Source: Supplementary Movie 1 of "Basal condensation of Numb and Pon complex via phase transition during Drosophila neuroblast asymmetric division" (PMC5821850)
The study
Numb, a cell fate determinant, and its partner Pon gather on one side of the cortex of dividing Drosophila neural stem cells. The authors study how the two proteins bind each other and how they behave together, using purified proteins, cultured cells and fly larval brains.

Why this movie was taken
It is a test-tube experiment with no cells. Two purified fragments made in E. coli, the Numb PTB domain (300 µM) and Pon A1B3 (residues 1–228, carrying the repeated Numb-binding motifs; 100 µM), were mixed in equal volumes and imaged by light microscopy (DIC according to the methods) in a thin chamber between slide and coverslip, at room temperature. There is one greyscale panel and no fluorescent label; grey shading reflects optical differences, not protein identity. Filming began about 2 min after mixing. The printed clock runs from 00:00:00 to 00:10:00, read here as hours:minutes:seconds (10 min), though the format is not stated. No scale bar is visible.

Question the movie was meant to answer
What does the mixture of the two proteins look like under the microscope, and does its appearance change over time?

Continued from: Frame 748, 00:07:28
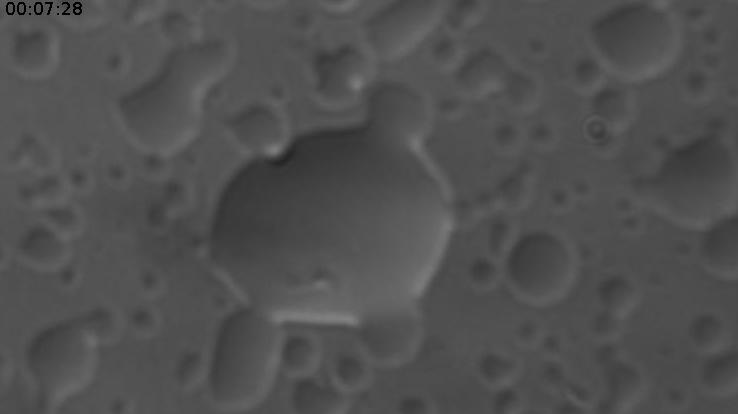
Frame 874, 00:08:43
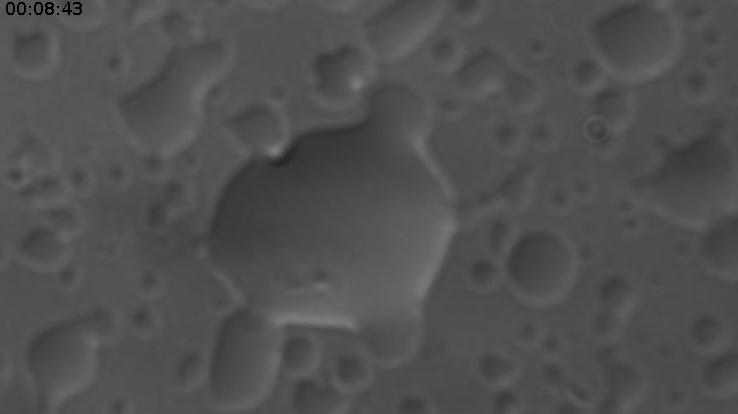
The big PTB–Pon condensate is in a slow phase, with surface tension smoothing the necks opened earlier while new ones widen. The lower neighbour's side runs almost straight into the body's margin by 00:08:43, partly filling the pinch between them, and the step beside the upper neighbour slopes more gently. The opening into the capsule-shaped body keeps widening, so the two now share one interior. The notch neighbour is probably joining as well: on one side of the contact its rim has faded into a smooth slope, although a sharp bright and dark edge persists beside it.

The outer outline creeps outward by only a few percent and the lobes still bulge. Bonds probably still rearrange, but viscosity and contact with the glass hold back full rounding. Gradual stiffening of the network would look similar.

The large condensate at the far side keeps its tapered point, which is now broader at its base, as expected if the merged material is being drawn in.

No droplet clearly crosses the big body now. A small dark one appears at the opposite edge of the field at 00:08:19, so some material may still be suspended. The long-lived mark inside the body persists.

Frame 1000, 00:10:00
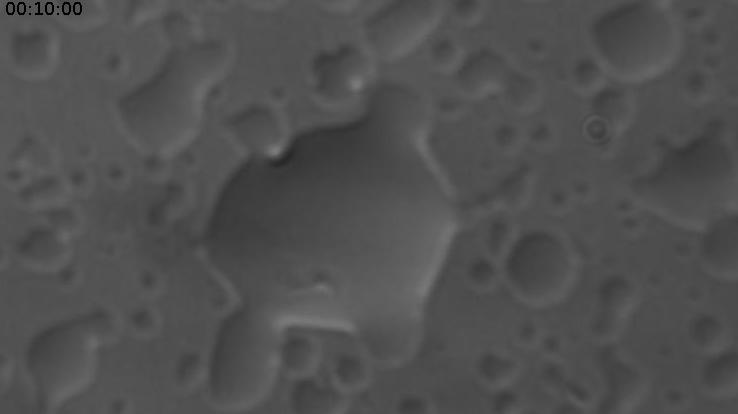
The attached PTB–Pon condensates are still coalescing slowly at ten minutes. Beyond the big body's cornered end, a small pair that had a narrow junction is now one smoother, elongated body, and another pair nearer the lower edge has smoothed similarly. The capsule-shaped body is plainly part of the big one, through an opening that is still widening. The notch neighbour connects too, through a narrow gap beside the sharp edge that remains, so contacts that resisted longest can also give way.

The outer outline barely moves over this last minute. Bonds at the contacts probably still rearrange, while viscosity, contact with the glass or gradual stiffening prevents full rounding.

An occasional droplet still crosses: a faint one appears inside the lower edge at 00:09:09, reaches the slanted margin nearest the cornered end by 00:09:21 and is gone by 00:09:33 without leaving a bulge. Its departure or merger cannot be distinguished. Overall, this cell-free mixture forms dense droplets that fuse, relax and spread over minutes, consistent with a viscous liquid that wets the glass; molecular exchange was not measured here.

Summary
Numb PTB and Pon A1B3 fragments, with no cell or membrane, separate into condensed droplets and dilute solution. Probably Pon's repeated motifs each recruit PTB domains, linking them into a network. Droplets are already present at 00:00:00, about 2 min after mixing, so their formation was not filmed. During the first minute, flow carries small suspended droplets past larger condensates attached to the glass; it stalls and reverses at about 00:00:24–00:00:29. Most apparent contacts are crossings at different depths, and a lower-right pair separates when the flow turns. Moving droplets become scarce, falling about sevenfold by 00:03:40.

Attached condensates do fuse. The peanut-shaped pair looks joined by 00:00:40, its waist fills from about 00:00:48, and it is nearly a capsule by 00:03:40. Other necks open from about 00:01:36. They also spread: the big body covers about a fifth more area by 00:02:26 and over a third more by 00:04:57. From about 00:04:07 it opens into two round neighbours, then into the capsule and, late and narrowly, probably the notch neighbour. By 00:10:00 it is a large, lobed, irregular body. Viscosity, the glass or gradual stiffening prevents full rounding.

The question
The mixture looks like a suspension of smooth, mostly round droplets of many sizes, with one large cornered condensate (00:00:00). Its appearance does change: neighbours merge, necks fill, condensates widen and pale, and suspended droplets disappear (compare 00:00:40, 00:03:40 and 00:10:00). The movie answers this descriptive question clearly. It answers only partly whether the condensates are liquid: lasting fusion and slow smoothing support a viscous liquid, but rounding is incomplete and molecular exchange is not measured. In the paper's companion bleaching movie, a bleached Cy3-Numb PTB droplet regains about half its lost signal in about 70 s, which supports exchange with the solution. This movie also cannot show that both proteins are in the droplets or required, because there is no label and no single-protein control; a review of the work reports that either protein alone stays homogeneous [PMC8508713].

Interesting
First, contacts differ greatly in delay. Some pairs join within the first minute, while the neighbour at the upper notch shows a thinning rim only near 00:07:28 and keeps a sharp edge beside its gap at 00:10:00. A film of dilute solution, a depth difference or a surface barrier could delay fusion. I am confident of the difference, not the cause. Confocal z-stacks and optical-tweezer contacts would test it.

Second, necks fill while whole shapes barely shorten. Viscosity, drag at the glass and ageing all fit. The contact lines are not simply pinned, since they advance for minutes. Fusion on passivated glass, with FRAP at increasing ages, would separate them.

Third, the condensates probably flatten on the glass. A round one with no visible merger widens by about a fifth while its shading falls by about half, yet fixed dust keeps its sharpness. Swelling or a falling protein density could also lower the shading, and focus drift at the droplets is not excluded. In the companion Pon A1B2 movie contrast does not fall, so this is not inevitable. Side-view confocal imaging would test it. Supported lipid bilayers could ask whether similar spreading occurs on membranes; any link to the neuroblast cortex is a guess.

